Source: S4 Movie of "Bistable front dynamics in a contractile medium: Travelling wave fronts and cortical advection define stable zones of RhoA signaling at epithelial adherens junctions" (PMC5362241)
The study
The authors combine a mathematical model with live imaging of cultured epithelial cells to ask how the spatial distribution of active RhoA at cell-cell junctions is set, and what actomyosin contractility does to it.

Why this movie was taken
It is the drug-washout experiment. MCF-7 human mammary epithelial cells express GFP-AHPH (shown in grey), a location biosensor from the C-terminus of anillin that binds active, GTP-loaded RhoA. Cells were pretreated for 1 hour with 30 μM Y-27632 (one figure legend says 60 μM), a ROCK inhibitor used to block myosin II contractility. The drug was then diluted by about 85% with fresh medium, according to the caption after 3 min of imaging; the label "-Y27632" marks washout and is already present at 0 min. Single panel, spinning disk confocal, maximal projection of a z-stack, one stack per minute; the printed clock runs from 0 to 149 min. No scale bar; acquisition was 0.211 μm per pixel, but it is unsure whether this file keeps that scale.

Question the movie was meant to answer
Does the distribution or intensity of the GTP-RhoA signal at cell junctions change over time after the inhibitor is removed, and if so how?

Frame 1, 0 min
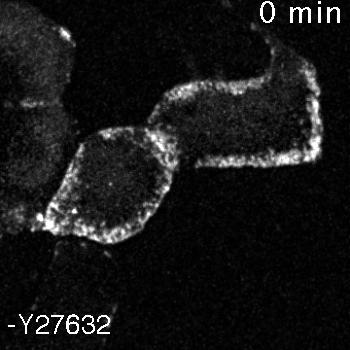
These MCF-7 cells are joined by E-cadherin junctions, where active RhoA drives contraction: GTP-RhoA engages ROCK, ROCK promotes myosin II activity, and myosin pulls on junctional actin, most strongly at the apical zonula adherens. GTP-RhoA persists only while GEFs load it faster than GAPs switch it off. Other work in epithelia indicates that myosin II also feeds back, with ROCK held at the junction restraining recruitment of a RhoA-inactivating GAP. Because Y-27632 acts downstream of RhoA, removing it tests whether returning contractility reshapes the RhoA zone itself. The drug is only diluted, so some inhibition may remain.

At 0 min, by the caption's timing, the cells are still inhibited. RhoA is not absent from their borders: AHPH marks wide, granular bands along most edges of the two bright cells, with broad patches where they meet and at some corners, and much less signal in their interiors. Active RhoA therefore appears spread over a wide cortical zone, probably because weak contractility fails to focus it, although projecting a slanted lateral membrane would also widen the band. The dim pair beside them has a thinner, fainter shared junction, probably partly reflecting lower biosensor expression. Dark surroundings may hold non-expressing neighbours, so most borders cannot be assigned to one cell.

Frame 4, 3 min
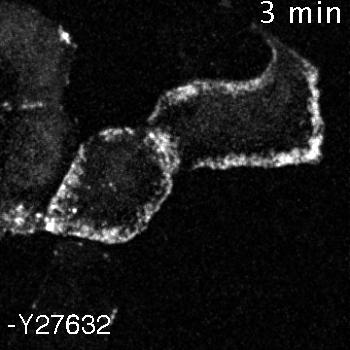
By the caption's timing these three minutes are the inhibited baseline, with the drug diluted only about now, and the cells hold a steady state: GTP-RhoA keeps its wide, granular cortical zone, with no consistent narrowing or brightening. Within that zone the AHPH grains rearrange from minute to minute while the overall bands persist. That fits local RhoA cycling and biosensor exchange, though small membrane folds moving through the projected stack could look similar.

Two local differences appear at 3 min. AHPH is brighter in the neighbour touching the rounder cell's pointed corner, and the larger cell's concave edge is marked more evenly toward its tapered extension. Both are clearest in this single time point, and adding medium could shift focus, so neither yet shows contractility returning. Cell outlines barely move, so there is no visible sign of a contractile pull.

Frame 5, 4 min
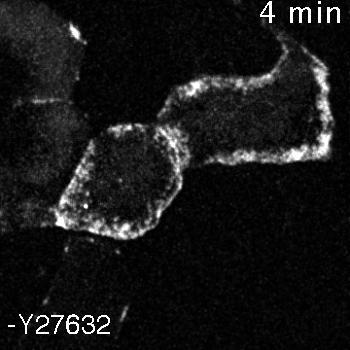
The cells have only just had their inhibitor diluted, and GTP-RhoA still occupies the wide, granular cortical zone of the inhibited state. All cells shift together by a similar amount without changing shape, as expected if adding medium nudged the dish. This supports the caption's washout time and is not contraction.

The AHPH patch in the neighbour at the rounder cell's pointed corner has faded again, so its brightness at 3 min was transient or focus-related. A finer line of AHPH now stands out within the broad patch where the two bright cells meet, and the dim pair's junction looks thinner and more continuous. Early focusing of RhoA is possible, but a small focus change could sharpen both, and the larger cell's bands stay wide.

Y-27632 competes reversibly with ATP, so ROCK can begin recovering as drug leaves the cells. About 15% remains, roughly 4.5 μM (9 μM if 60 was used), probably enough to keep ROCK partly inhibited.

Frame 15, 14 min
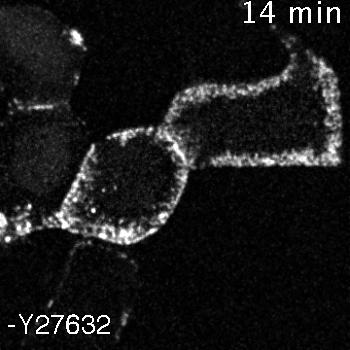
GTP-RhoA has not focused ten minutes after dilution; its cortical zone gains signal instead. AHPH rises by about a quarter along both the contact between the bright cells and the larger cell's upper border, while the diffuse signal inside the larger cell falls slightly. The contact brightens in a step within two or three minutes of dilution, which fits a refocus. The upper border gains slowly, so more biosensor may be binding newly loaded RhoA there. In the larger cell, bright clumps give way over several minutes to a finer, more uniform grain, while the band stays wide and is, if anything, broader at the far end.

The contact alone hints at a narrower zone: its broad patch dims on the larger cell's side, leaving a sharper line. The rounder cell's outer edge becomes a smoother arc and the larger cell's lower edge straightens, perhaps from rising cortical tension, but neither cell clearly shrinks.

The neighbour at the pointed corner is bright from 5 min and stays so, so its dimness at 4 min was probably a brief focus change rather than loss of active RhoA. Its own zone is broad and granular.

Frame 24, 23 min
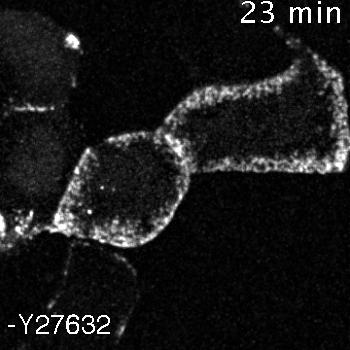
Active RhoA still occupies a wide zone about 20 minutes after dilution, and the zone now changes unevenly, sharpening on some edges while broadening on others. The larger cell's upper band widens by about a quarter and keeps gaining AHPH, so there is no net focusing yet. On its far edge, by contrast, the band thins gradually, most clearly beside the tapered extension. Its lower edge gains a crisper outer margin while loose, granular signal still reaches inward. The rounder cell's lower edge likewise pairs a fine rim with a broad inner haze. At the contact between them, the patch on the larger cell's side shrinks further, and a short segment brightens from about 18 min, so the earlier narrowing there has held.

Partial return of ROCK and myosin activity could be concentrating RhoA at the sharper edges, though steeper lateral membranes would also narrow a projected band. The larger cell's shoulder near the contact smooths into a slope, probably under tension. Yet the bright pair lengthens slightly, as the far edge moves outward and the rounder cell's pointed corner moves the opposite way, so spreading or pulling by neighbours fits better than overall contraction.

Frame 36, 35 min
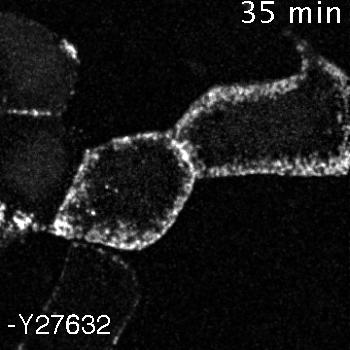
GTP-RhoA is now focusing along individual borders about 30 minutes after dilution, and the rounder cell shows it best. On the side facing the dim pair, its broad AHPH band thins from the upper corner downward until a fine line remains along the upper half. The weakly marked gap beside that corner fills by 33 to 35 min, giving a nearly continuous rim. The lower part of the cell, near its pointed corner, keeps a wide granular zone, so focusing is uneven even within one cell. The bright neighbour at that corner starts to change too, as its broad zone breaks up and draws in to a few dense clumps near the shared border.

The rounder cell also becomes more angular as its upper and lower outer edges straighten, which fits rising junctional tension as ROCK and myosin recover. Its pointed corner stays almost fixed while its contact with the larger cell moves away, so the cell is being stretched rather than shrinking. Stretching could itself steepen or flatten membranes and alter the projected band width.

The larger cell does not follow: its upper band reaches its greatest width and its lower band remains broad. Its far edge looks thinner and dimmer but is leaving the field, so that change is hard to judge.

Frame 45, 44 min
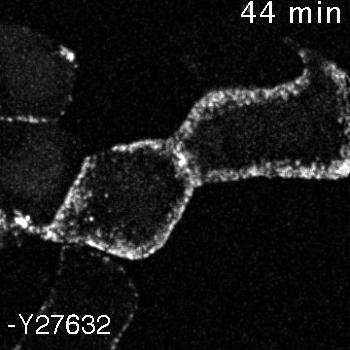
GTP-RhoA keeps focusing in the rounder cell about 40 minutes after dilution, and the process now reaches the lower part that had lagged. Gradually from about 38 min, the inner AHPH haze along the lower edge thins while a bright rim remains. The outer edge below the contact with the larger cell straightens as its band narrows, and the patch at the pointed corner shrinks. Recovering ROCK and myosin could be confining RhoA as tension rises. The pointed corner is also drawn outward into a sharper tip, however, so stretch and membrane reorientation may contribute.

Focusing is neither uniform nor one-way. The weakly marked gap beside the upper corner reopens by about 40 min, so the nearly continuous rim noted at 35 min was temporary. The contact with the larger cell flattens from a bulging arc and its line becomes patchier and broader again, while the larger cell keeps wide bands. RhoA control therefore seems to differ between borders, even where cells share the same diluted drug.

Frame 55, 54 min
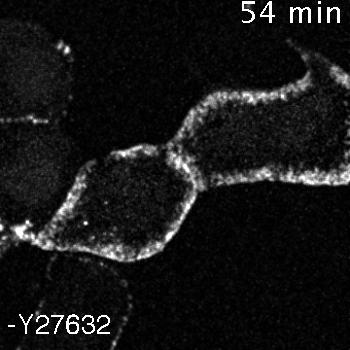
The rounder cell is clearing GTP-RhoA from the inner part of its cortical zone about 50 minutes after dilution. On the side facing the dim pair, the inner AHPH haze near the pointed corner fades gradually, mostly after 47 min, leaving an even band. The rim does not brighten as the haze goes, so this looks like local loss of active RhoA rather than visible gathering toward the border. The fine line on that side's upper half has widened again, however, so this border is becoming more uniform rather than steadily thinner. The lower edge beside the pointed corner narrows to a rim, while a broad granular patch persists farther along.

Recovering ROCK and myosin could be confining active RhoA. Yet the pointed corner is still drawn outward and the adjoining edges curve inward, so the cell is elongating under load, and membrane tilt could also change the bands.

The larger cell now joins in: its upper band narrows by nearly a fifth from the width it had at 44 min, and its lower bands by about a tenth, with fewer loose grains inside. Its contact with the rounder cell regains a more continuous line along the lower half, so the patchiness at 44 min was partly reversible. The gap beside the upper corner persists.

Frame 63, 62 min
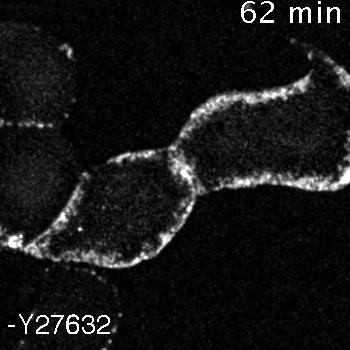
GTP-RhoA keeps redistributing about an hour after dilution, focusing on some borders of the rounder cell while spreading again on others. On the side facing the dim pair, its AHPH band thins gradually from the upper corner, and by 62 min a fine outer line reaches the pointed corner with only patchy haze inside. The lower edge beside that corner does the reverse: its narrow rim broadens into a granular zone from about 57 min, so the narrowing seen at 54 min did not last.

The pointed corner moves farther outward as the thinning side bows inward, consistent with a border under load. Recovering ROCK and myosin could focus RhoA there, but elongation may also tilt one side's membrane steeper and the other flatter.

Near the bright pair's contact, the rounder cell's upper edge straightens and AHPH becomes continuous up to the larger cell. The larger cell's upper band becomes more compact and its shoulder smoother, but their shared contact stays broad.

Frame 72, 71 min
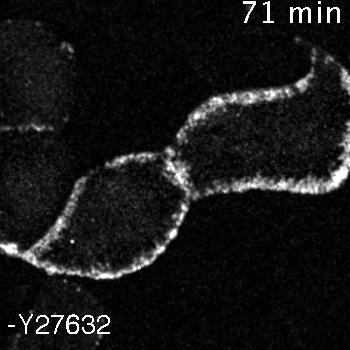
The rounder cell is confining GTP-RhoA to a narrower cortical zone along its lower side, a little over an hour after dilution. The broad granular AHPH zone there thins gradually to a bright, nearly continuous rim, so the broadening at 62 min was temporary. Along the edge below the contact with the larger cell, inner clumps also give way to a thin, beaded rim. The side facing the dim pair instead evens into a moderately wide band, losing its fine outer line.

The bright neighbour at the pointed corner completes the clearest focusing so far. Its clumps flatten into one continuous bright line that runs into the rounder cell's rim, and the zone is now about half as deep as it was at 5 to 14 min.

The rounder cell has also stopped elongating: its contact with the larger cell shifts back toward it while its lower edge bows outward. Focusing here therefore does not require continued stretch, which modestly favours recovering ROCK and myosin, although rounding could steepen the lateral membrane. The faint neighbour below recedes as that edge advances, so changing resistance from it may contribute.

The larger cell's far edge returns to view with a wide, bright band, and the bright cells' contact stays broad, so focusing is incomplete. The upper-corner gap persists.

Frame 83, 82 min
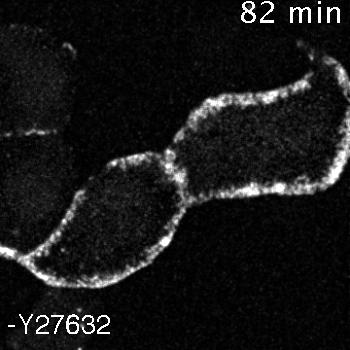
The rounder cell continues to confine GTP-RhoA, but the narrowing has switched sides, about 80 minutes after dilution. On the border facing the dim pair, the moderately wide AHPH band thins gradually as the border straightens, leaving a fine, beaded line with a few inner clumps near the pointed corner. The lower side regains a granular inner zone while its bright outer rim persists, so the narrow rim at 71 min has partly relaxed. From about 80 min a bright AHPH spot flares in the rim farther toward the larger cell. The lower side also bows farther outward, suggesting that tension, membrane tilt and RhoA confinement are changing together.

The contact between the bright cells also becomes more compact, mostly in the last few minutes, as its lower end shifts toward the rounder cell. ROCK and myosin recovery could be narrowing this long-broad zone, but reorientation of the contact could too.

GTP-RhoA does not simply accumulate everywhere: the upper-corner gap widens, and AHPH drops out along the larger cell's concave edge at the base of its extension. The larger cell's other bands stay fairly wide, and a small AHPH-lined loop rises from the inside of its lower band from about 77 min, probably a fold of membrane or a vesicle.

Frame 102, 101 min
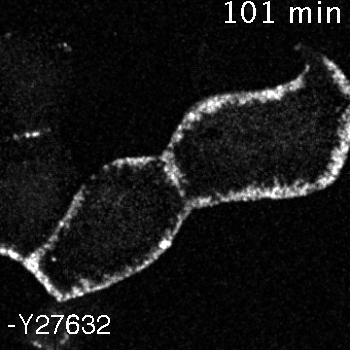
The rounder cell now resembles a junction network under tension, with GTP-RhoA confined to much of its lower boundary about 100 minutes after dilution. Its bowed lower side is drawn out gradually into an angular corner, clear by 92 min, flanked by two nearly straight edges. The AHPH band there thins to a bright rim, keeping an inner patch near the new corner. The faint neighbour below probably anchors this corner, so traction from it could contribute alongside recovering ROCK and myosin.

The contact between the bright cells narrows further and tapers to a fine line at its lower end, so the change at 82 min has held. The bright AHPH spot on the rounder cell's lower edge blurs at 84 to 86 min, then persists from about 88 min, perhaps a local RhoA cluster or fold.

The larger cell's bands change little, holding the moderately narrower width they reached earlier, and its far curve stays the widest. The AHPH-lined loop in its lower band breaks into dots at 97 to 98 min but re-forms by about 100 min. Lasting over 20 minutes, it is more likely a membrane fold or vesicle than a passing fluctuation of RhoA. AHPH returns as a thin line at the extension's base, while the dim pair's junction shortens into fragments.

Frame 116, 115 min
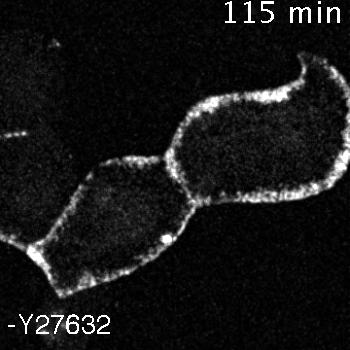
The larger cell resumes confining GTP-RhoA almost two hours after dilution, but only on one side. Its lower AHPH band sheds inner spikes, loses its loop and thins near the contact with the rounder cell, where both width and total signal fall by a quarter or more. Its upper band does the opposite: it brightens without narrowing and separates into two dense patches joined by a thinner stretch. Recovering ROCK and myosin organising the cortex could produce both, though a steeper lateral membrane could also narrow the lower band. The bright cells' contact thins slightly, especially toward its lower end, so its earlier narrowing continues.

In the rounder cell, AHPH beads bridge much of the upper-corner gap as the side facing the dim pair straightens. AHPH becomes denser at the old pointed corner, where several borders meet and tension may concentrate, and the short edge below it bends inward. The lower edge loosens again, with a larger inner patch, so focusing remains reversible.

The bright spot there now sits just inside the rim, favouring a membrane fold or vesicle over a RhoA cluster within the junction.

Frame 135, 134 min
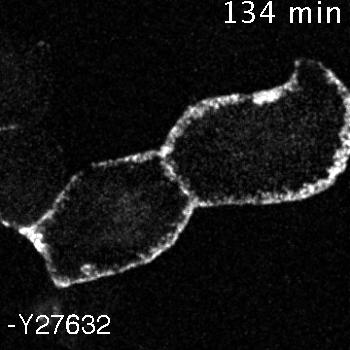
The bright cells now hold GTP-RhoA in narrower, straighter borders a little over two hours after dilution. In the rounder cell, the AHPH band facing the dim pair first widens inward, then thins from about 128 min. The upper edge follows, its broad band collapsing to a nearly straight line that joins a bright vertex at the larger cell. Their contact also straightens and stays thin. Straight borders meeting at dense vertices fit rising tension as ROCK and myosin recover, although steeper lateral membranes could contribute. Diffuse AHPH over the middle of the rounder cell rises modestly, so some biosensor may be leaving the narrowing cortex.

The lower edge loses its inner patch by about 125 min, but a small AHPH-lined ring appears there by 131 min, probably a membrane fold or vesicle. The earlier bright spot is gone by 116 min, so it was not a stable junctional RhoA cluster. Nearer the contact, this edge regains inner haze, and the bridge across the upper-corner gap does not last.

The larger cell's lower band thins further, while one dense upper patch disperses into an even band and the other persists. Its far edge remains wide, so confinement is still incomplete.

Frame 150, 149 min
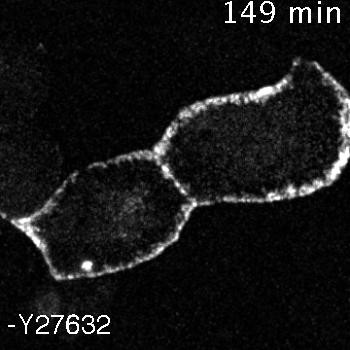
The cells end with GTP-RhoA in a narrower cortical zone on most borders, nearly two and a half hours after dilution. In the larger cell, the remaining dense upper patch thins and stretches along the membrane, mostly after 142 min, though it is still the brightest part of a now more even band. Its lower band is thin near the rounder cell, but the curve toward the far edge stays broad and bright. The rounder cell's lower edge loses the inner haze near the contact, and the dense AHPH at its old pointed corner resolves into finer borders. The bright cells' contact stays thin and straight, about 40% narrower than at the start, while the upper-corner gap persists.

The ring inside the lower rim condenses into a bright spot by about 138 min, probably a compacting fold or vesicle.

Overall, active RhoA becomes confined rather than more abundant: the rounder cell's borders lose AHPH as they narrow, and only the larger cell's upper border ends clearly brighter. This fits recovering ROCK and myosin feeding back on RhoA, which other work says can set the size and borders of its zone (PMC5629210). Membrane tilt, neighbour traction and the absence of a matched control without washout leave that cause unproven.

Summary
In these MCF-7 cells, RhoA-GTP activates ROCK, ROCK promotes myosin II activity, and myosin tenses the junctional cortex. Blocking ROCK with Y-27632 therefore leaves RhoA itself able to load GTP. At 0–4 min, AHPH marks wide, granular cortical zones in the two bright cells, so active RhoA persists under inhibition but is poorly confined. For 20–35 min after dilution the zones gain signal, and the larger cell's upper band widens while other edges begin to sharpen. Narrowing then comes in two phases. From about 35 to 71 min the rounder cell's borders and the larger cell's bands tighten, with local reversals, and the bright neighbour's broad zone collapses to a line. After a slower spell, the bright cells' contact, the rounder cell's upper edge and the larger cell's lower border thin further, mostly after 100 min. By 149 min most borders are thin and many meet at sharp vertices, although the larger cell's far curve remains broad. Recovering ROCK and myosin probably confine RhoA. Other work gives two routes: myosin-held ROCK excludes the inhibitor Rnd3 and its partner p190B RhoGAP, and contractile flow carries signalling molecules along the cortex (PMC6546806). The first alone would preserve RhoA, so it does not by itself explain a narrower zone.

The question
The movie answers largely. Distribution changes: the area carrying strong signal grows by about a fifth by 10–15 min, then falls to about a quarter below its starting value. The contact narrows by about 40% and the larger cell's lower border near it by about half, but the larger cell's upper border ends nearly as wide as it began. Comparing 0 and 23 min with 71 and 149 min shows this best. Overall intensity does not rise: total signal in the bright pair ends about 13% lower, similar to the slow decline in the untreated companion recording. Locally, the rounder cell's borders lose half or more of their signal and the larger cell's upper border gains about 60%. The companion recordings support the link to ROCK: untreated borders keep their width, and adding the drug broadens them within about ten minutes. Residual drug, membrane tilt, neighbour traction and the lack of a matched control without washout leave the cause unproven.

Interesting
1. Borders confine RhoA at different times and reversibly: the rounder cell's lower side widens by 62 min, narrows by 71 and partly loosens by 82, while the adjoining neighbour goes from a broad granular zone to a line between about 30 and 71 min and stays focused. Local tension or regulator supply may set each border's state. I am fairly sure of the asynchrony, not its cause. Laser ablation with myosin imaging and unprojected stacks would test this.

2. AHPH-lined loops and spots form inside narrowing borders: a loop in the larger cell's lower band from about 77 to 105 min, a bright spot in the rounder cell from about 80 to 115 min, and a ring from 131 min that condenses to a spot persisting at 149 min. Tightening cortex may fold or internalise surplus membrane. The structures are clear; their identity is a guess. A membrane dye, endocytosis block and a GTP-RhoA-blind AHPH mutant would help.

3. The companion recording of p190B-depleted cells shows Y-27632 still broadening the zone, roughly doubling one border's width in 80 min. Removing contractility may therefore spread active RhoA without needing this inhibitor, which favours flow or another regulator. Confidence is moderate, as one border was measured and residual p190B is unknown. Washout in depleted cells, with cortical flow tracked, would test it. The dim pair cannot help here: its junction is thin from the start and shortens from its outer end until none is left in view at 149 min, while both cells fade.

